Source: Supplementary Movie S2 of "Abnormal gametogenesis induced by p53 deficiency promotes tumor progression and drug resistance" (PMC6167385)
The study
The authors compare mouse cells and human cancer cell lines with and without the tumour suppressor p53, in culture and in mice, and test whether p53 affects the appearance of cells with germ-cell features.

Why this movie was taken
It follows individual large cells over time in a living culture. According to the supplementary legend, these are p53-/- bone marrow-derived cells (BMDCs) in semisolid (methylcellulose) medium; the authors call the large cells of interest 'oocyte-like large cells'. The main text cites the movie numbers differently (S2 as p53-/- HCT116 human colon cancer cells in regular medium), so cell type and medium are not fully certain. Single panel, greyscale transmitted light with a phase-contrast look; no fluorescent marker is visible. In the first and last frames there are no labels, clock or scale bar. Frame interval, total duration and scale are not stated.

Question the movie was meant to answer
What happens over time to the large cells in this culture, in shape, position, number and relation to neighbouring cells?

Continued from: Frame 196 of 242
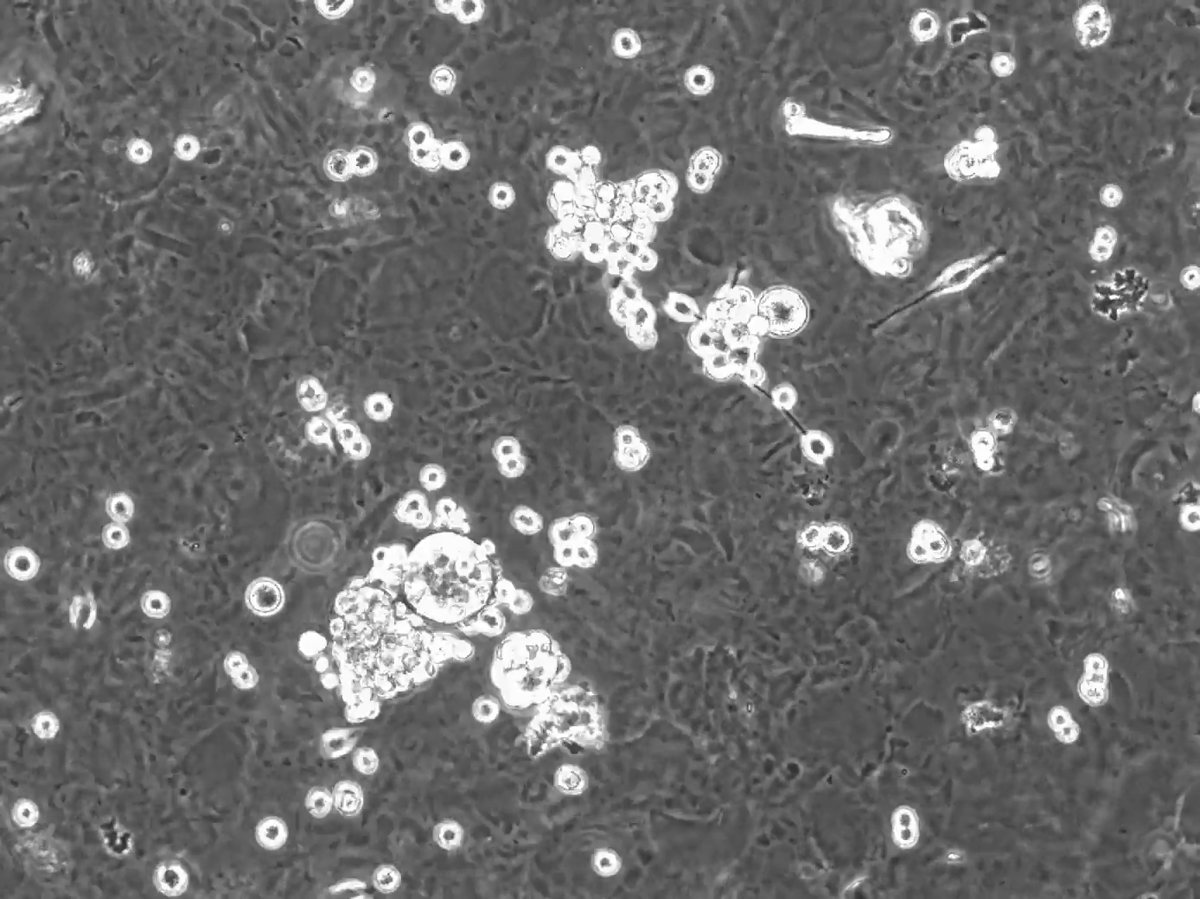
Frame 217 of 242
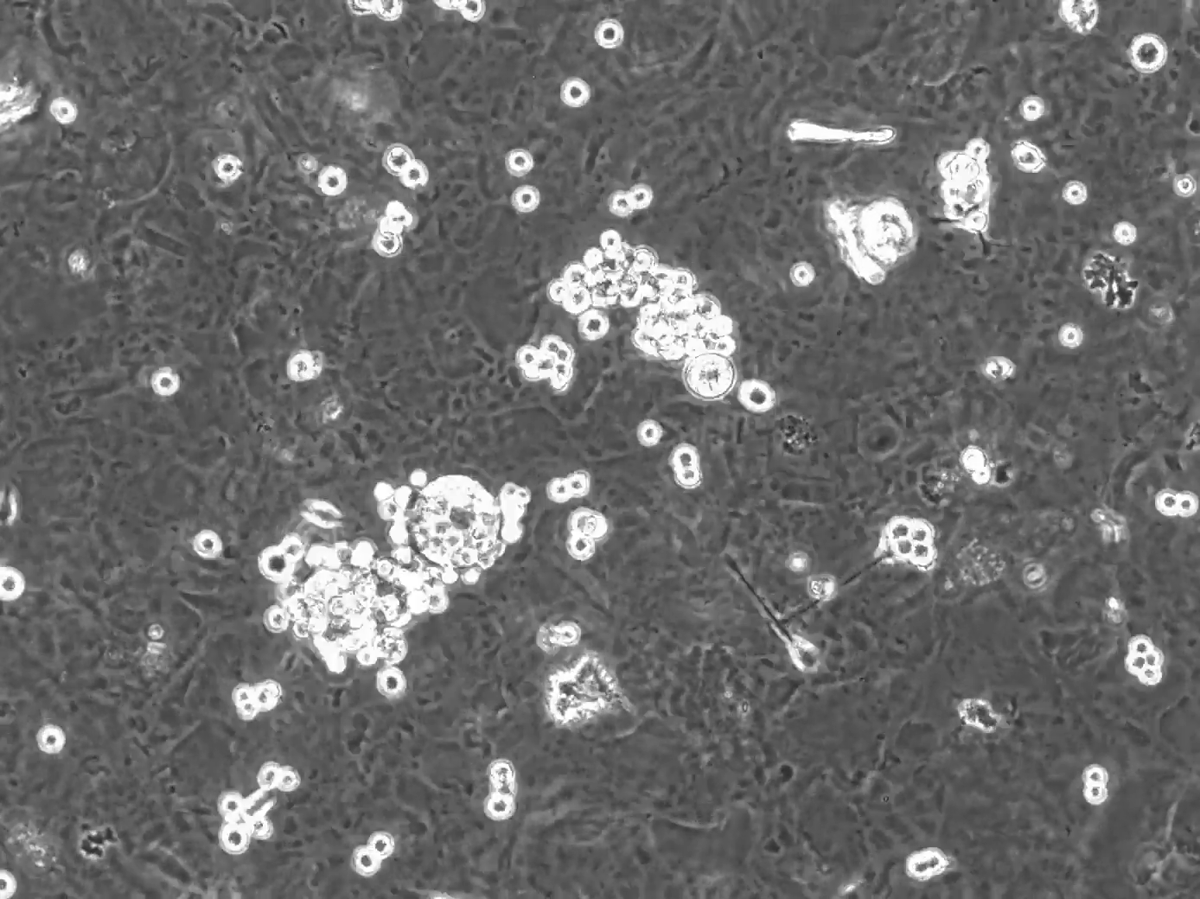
The small cells are consolidating into larger groups, while the large cell stays attached but distinct. The rosette leaves its ragged neighbour, which holds its place and is probably anchored, and docks beneath the large cell. There it loosens into small cells and blends into the granular aggregate, so the rosette looks like a multicellular cluster rather than another giant cell.

The large cell moves around the top of this mass, keeping its size and most of a smooth rim, which favours adhesion over fusion. A tapered cell briefly sends a straight process, nearly two large-cell diameters long, to its flank, then loses it; the large cell stays round, so any pull is too weak or brief to deform it. Its few large compartments become many smaller ones, but rotation, focus or overlying cells could explain this. I see no division.

The mobile aggregate joins the central cluster, separates from it, is briefly tied to a spindle cell by a long straight process, then rejoins the cluster as that gap closes, as traction might produce. The spindle near the anchored aggregate loses one process before disappearing from that spot. Late on, a tadpole-shaped cell shows two long processes, one reaching a four-cell group, again suggesting rapid protrusion and contact.

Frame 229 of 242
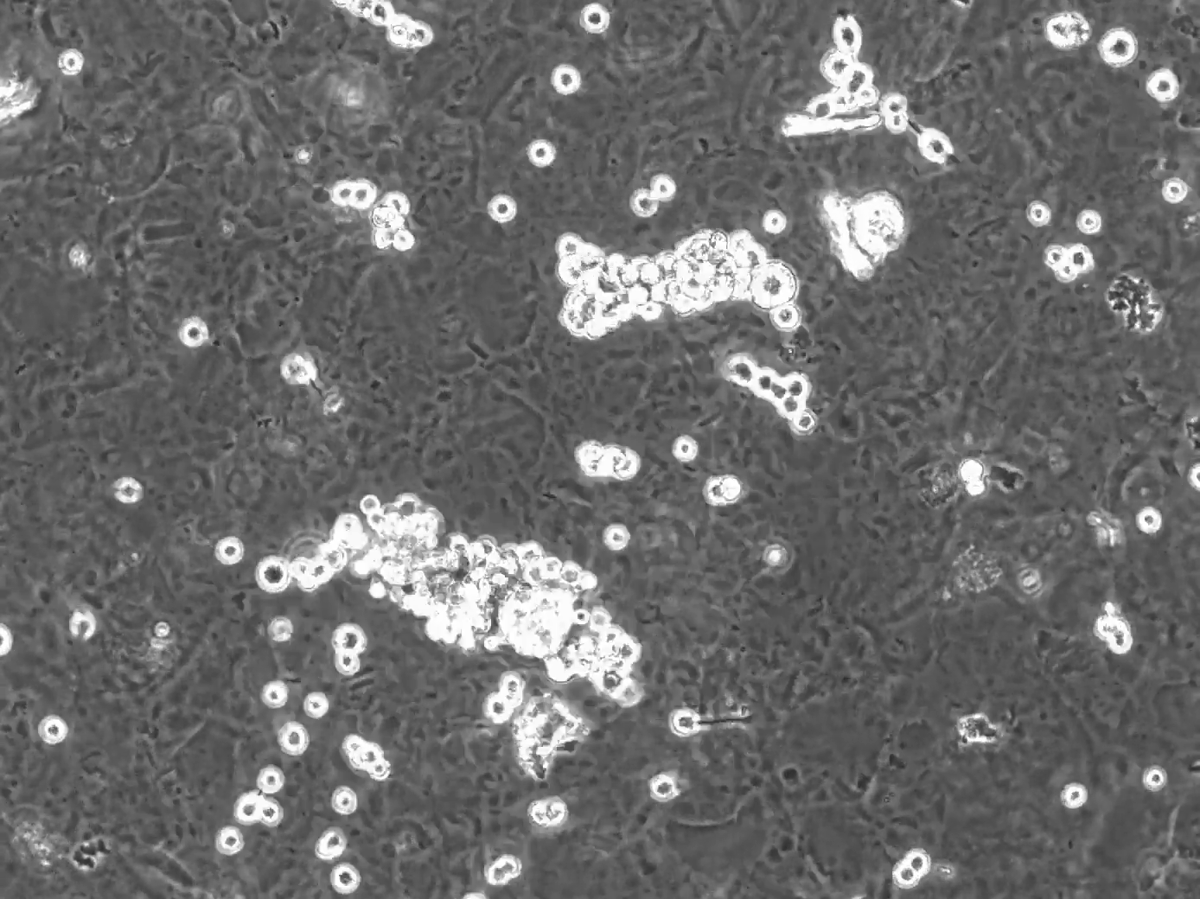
The large cell finally loses its round shape, its first clear change in form. It stays round and smooth-rimmed while moving toward the right end of its mass, then abruptly becomes oval, with dark, straight processes at its upper edge and small cells heaped along one flank. By the end the mass is sausage-shaped, and only a smaller bright patch without a traceable rim marks where the large cell probably lies. Traction by attached cells could have squeezed or stretched it, but burial under its coat, collapse or rupture are also possible. I see no daughter cells, so this is not evidence of division, and its earlier robustness no longer holds without qualification.

Beside it, spindle cells appear, touch through a process, and give way to a small round group, again consistent with reversible rounding. The central cluster and mobile aggregate, nearly parted, close into one bar that swings round. Another group docks with the rod and strings out along it, while the four-cell group, once tethered to a spindle, becomes a chain nearer the central cluster.

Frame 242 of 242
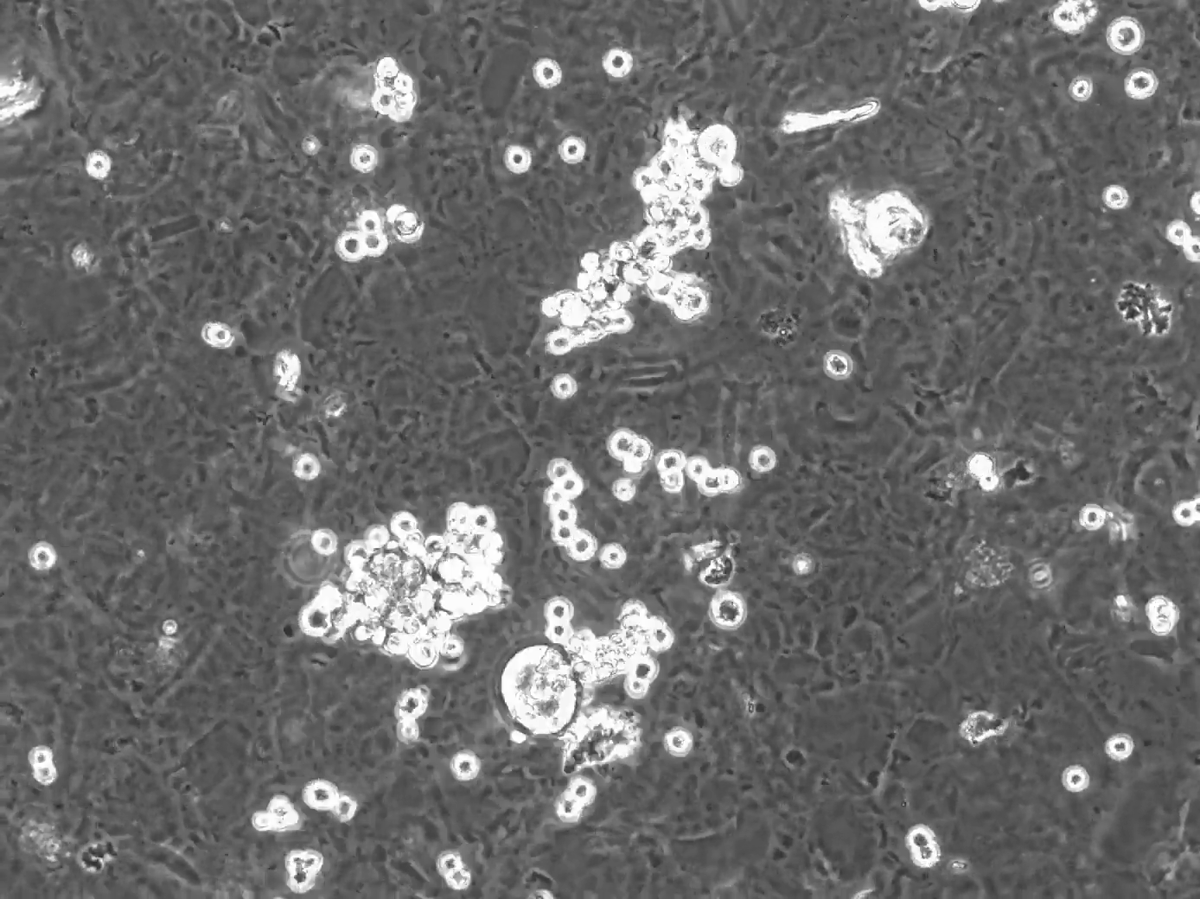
The large cell changes shape again and again and still recovers, so collapse or rupture, which I left open, is now unlikely. Its rim reappears at once, around a broad, nearly round body between the small-cell mass and the ragged, probably anchored body. It then becomes triangular, pointed and about 1.4 times its usual diameter long, stretches sideways, turns angular with a side lobe, and takes a flat-topped form before rounding. After one more oval phase it ends nearly round at its familiar size, with a continuous rim and granular interior. Several corners and pointed ends lie where small cells are attached, as expected if neighbours stretch it and cortical tension restores it, but the cell's own contraction or protrusion could produce the same shapes.

As it rounds up, the granular aggregate pulls away, briefly trailing a chain of small cells, while another small-cell group stays attached to the large cell. The upper bar briefly touches the anchored lobed body, releases it, then takes in a small group after a thin strand links them. Spindle cells nearby also change shape and position, consistent with continuing traction.

Across the sampled movie, I see the large cell persist through reversible contacts, with no demonstrated division or fusion. Its behaviour shows durability, not germ-cell identity or origin.

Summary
This culture behaves as a loose, reversibly adhesive community above an adherent layer. Small round cells bind one another and a much larger, smooth-rimmed cell, then release. The initial aggregate disperses by frame 32; the large cell breaks free alone, then pairs with a granular companion. They part by 46, rejoin by 58 and pivot by 65; better focus at 91 shows the companion is mostly small cells. It leaves view near 133 and packs against the large cell again by 196. Process-bearing cells extend and shorten from about 37, and from 91 their strands link aggregates, suggesting contractile traction, though flow may contribute. Some cells switch between spindle, round and star forms (112-139, 192-196). If this is p53-/- marrow, they may be macrophages or stromal cells, but no marker identifies them. The large cell wears a ring of small cells at 187, deforms repeatedly from 227 and is nearly round again by 242. In mouse fibroblasts, most cells made tetraploid by fusion are eliminated through p53 (PMC3248137), so p53 loss could let an abnormal giant survive, but the movie does not test this.

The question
Partly. The one clearly followed large cell persists throughout, with a nearly constant diameter until about frame 225. It then becomes oval, loses a traceable rim briefly at 229, takes pointed and angular forms, and rounds up by 242. It moves several of its own diameters, although the jump at 141 is field recentring. Small cells and aggregates repeatedly attach and leave (46, 58, 172, 187, 217). A second, somewhat smaller giant cell appears only at the field edge (9-18), and one like it at 128-134. I saw no division or fusion, no large cell turning into a multicellular sphere, and no new large cell arising; the companion is already granular at the start. The total area of bright cells stays roughly level from 92 to 242, giving no sign of strong net growth. Crowding, defocus and traffic across the edges could hide events. Origin, ploidy and germ-cell identity are not answered.

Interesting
First, the large cell deforms and recovers between frames 226 and 242. This could reflect a tense, elastic cortex pulled by neighbours, or its own contraction. I am fairly sure of the recovery, unsure of the cause; test with actin and membrane reporters, myosin inhibition and micropipette aspiration.

Second, small cells form a beaded coat around the large cell (163, 187) yet detach readily. The coat could mean selective adhesion, feeding on secreted material or mere stickiness. The coat is clear, its function unknown; test by blocking integrins or cadherins, and by comparing binding to size-matched beads.

Third, several round compartments recur inside the large cell (110, 163, 196). They could be multiple nuclei after failed division, vacuoles or engulfed cells. I am confident only that they recur, since focus and rotation alter them; test with DNA and membrane dyes in confocal stacks, and mixed-colour cultures to detect engulfment or fusion.

